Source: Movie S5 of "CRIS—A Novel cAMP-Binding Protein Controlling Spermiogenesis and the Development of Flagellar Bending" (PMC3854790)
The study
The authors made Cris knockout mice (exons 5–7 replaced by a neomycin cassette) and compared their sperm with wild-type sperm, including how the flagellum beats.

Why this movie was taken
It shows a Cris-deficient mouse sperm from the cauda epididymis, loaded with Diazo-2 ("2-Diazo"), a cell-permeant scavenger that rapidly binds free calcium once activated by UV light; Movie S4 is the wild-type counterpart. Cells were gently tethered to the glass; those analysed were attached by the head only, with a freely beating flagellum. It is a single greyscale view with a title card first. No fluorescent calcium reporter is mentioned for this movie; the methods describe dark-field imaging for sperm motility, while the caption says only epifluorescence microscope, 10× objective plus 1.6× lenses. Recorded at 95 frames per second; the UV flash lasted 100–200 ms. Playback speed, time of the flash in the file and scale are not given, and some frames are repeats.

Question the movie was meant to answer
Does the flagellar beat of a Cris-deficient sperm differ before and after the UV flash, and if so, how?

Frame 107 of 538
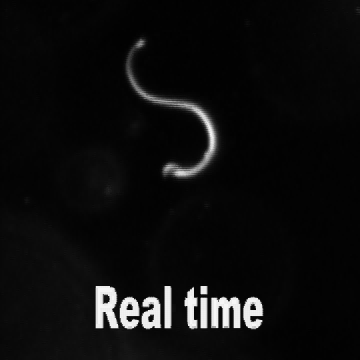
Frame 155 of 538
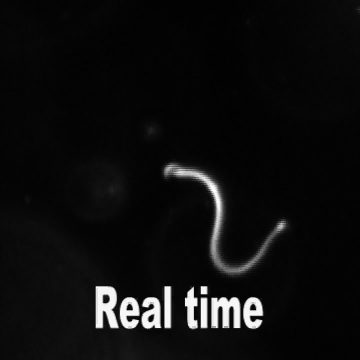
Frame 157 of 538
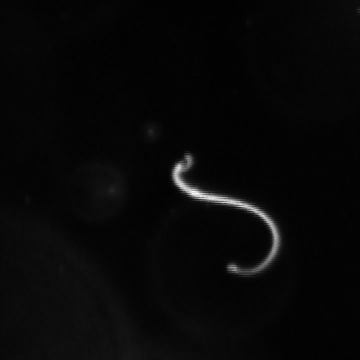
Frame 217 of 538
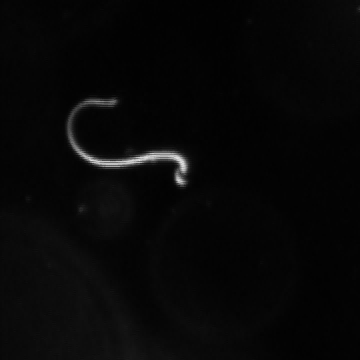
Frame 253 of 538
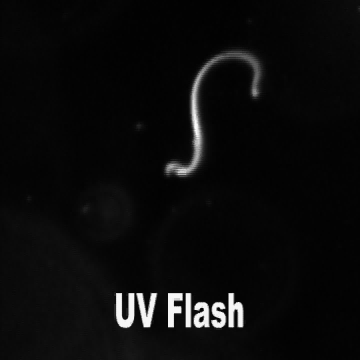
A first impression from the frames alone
The lost bend is the anti-hook one and is lost mainly at the base, which may point to a neck or midpiece calcium source. Seen in frames: the bend removed by the flash curves opposite to the head's hook and is weakest in the proximal part. Farther out the same bend sense is still deep (348, 361, 399). Established, from general knowledge that needs checking against the literature: CatSper lies in the principal piece, a calcium store lies near the neck, and different calcium sources have been linked to pro-hook and anti-hook bends in mouse sperm. Inference: in this mutant the pre-flash bias could be fed by neck-store or midpiece calcium, not only by CatSper. A passive alternative is that the compliant distal flagellum regrows the bend.

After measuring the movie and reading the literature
Calcium buffering removes anti-hook bend near sperm base
In the one mutant mouse sperm filmed, suddenly mopping up free calcium shrinks the bends that lean away from the head's hook in the part of the tail nearest the head while the outer tail keeps beating deeply; the one normal sperm filmed does the same more weakly, and neither movie can show where the calcium came from.

Mouse sperm have a hooked head, so a tail bend can be called pro-hook or anti-hook. The first reader saw that a calcium-buffering flash removes the anti-hook bend of a Cris-deficient sperm, mainly at the base, and suggested a neck or midpiece calcium source. The tests that suggestion needs (regional calcium, store depletion, CatSper block, local uncaging) cannot be run on these files. The source of the calcium stays untested.

What is seen, in one mutant cell: the sign is right. The main pre-flash bend turns opposite to the head crescent and matches the paper's anti-hook example. The base effect is real. Midpiece net bend falls from +24 to -6 degrees. Anti-hook peaks fall from 89 to 38, with 0 of 56 post-flash beats above the pre-flash median, while pro-hook troughs hardly move (-46 to -44). Farther out the anti-hook bend stays deep (142 to 115).

But "base" is too narrow. A brightness step near 48 px probably marks the end of the midpiece (inference). The next 40 px change as much (-29 versus -30 degrees), and that stretch belongs to the principal piece, where CatSper lies (established knowledge). There the pro-hook troughs also deepen, -49 to -57, so the change is partly a shift towards pro-hook and not only a loss. The order of events along the tail cannot be read because the drawn arrow covers it. The one wild-type cell shows a weaker version: midpiece anti-hook peaks 45 to 18, 0 of 83 beats above the earlier median.

A map of lost bend does not locate a calcium source. The whole cell was flashed, and a bend can change far from where calcium entered. The simplest account is a calcium-dependent anti-hook bias of the proximal tail, stronger in the mutant, relaxed by buffering. This is close to the authors' conclusion: bulk calcium was equal, so regulation is altered. They plot the asymmetry loss in 22 mutant and 24 wild-type cells, though some mutant cells do not show it, and their envelopes already show a straightened base. Their Discussion cites stores for anti-hook and CatSper for pro-hook bending. In wild-type sperm a CatSper blocker also abolishes most proximal asymmetry, so proximal location is no argument against CatSper; CatSper-zeta mutants that stay anti-hook keep a store contribution possible.

Other limits: no UV-only control found, and unequal visible flash length, one frame against five. New and small: position along the tail, and the separate behaviour of the two bend senses, in two cells.

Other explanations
1. Neck or midpiece store as the local calcium source (first reader), about 12%. For: the source's Discussion cites ref 35, store release favours anti-hook and CatSper pro-hook; midpiece change per length is slightly the largest. Against: equal total change in the proximal principal piece, weaker copy in wild type, equal bulk calcium. Decisive tests not possible here.
2. CatSper calcium reaching the proximal tail, about 13%. For: in PMC2729922 a CatSper blocker cuts asymmetry over the proximal 50 um by more than 80%. Against: bend sense relative to the hook not found in the passages read; CatSper-zeta-null sperm stay anti-hook.
3. UV damage or altered head attachment, about 7%. For: I found no UV-only control in the passages searched; neck s.d. falls from about 3 to 1.8 px and rotation about the tether nearly stops; flash visible for one frame in S5 versus five in S4. Against: beat persists, and the mutant trace in Fig 6F recovers at about 12 s, as reversible buffering could. This movie ends too soon to show it.
4. Passive regrowth of the distal bend: compatible with explanation 1; explains why the distal tail stays deep, not why the base loses its bias. Untested.

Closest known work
PMC3854790 (source, opened) is nearest: same anti-hook loss on calcium buffering, measured as one whole-cell angle. Left as new: the profile along the tail and the separate fate of the two bend senses, in one cell per genotype.
PMC2729922 (opened by passages): CatSper block reversibly removes proximal 50 um asymmetry in hyperactivated mouse sperm; different trigger, hook sense not found.
PMC5362262 (opened by passages): CatSper-zeta-null sperm have a rigid proximal flagellum and stay anti-hook; different mutant, no buffering.
PMC6357160 (opened by passages): curvature kymographs of a tethered mouse sperm, no buffering.
PMC1885980 (Marquez 2007): not in the open collection. Chang and Suarez 2011: not opened; known only through citations.

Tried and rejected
Repeated or spliced frames: none in the live part; difference jumps at 262 and 278 are the arrow graphic, those at 266-267 the flash. Head-end tracing jitter: tail-anchored tracing agrees. Chance drift: 30-frame midpiece means are +14 to +31 before and -18 to +2 after. Projection shortening: length unchanged. Base-to-tip delay: attempted, not resolvable because of the arrow. My first wording, that pro-hook bends do not move, holds for the midpiece only; in the mutant's 50-90 px zone they deepen. Searches found no position-resolved calcium-buffering result in mouse sperm.

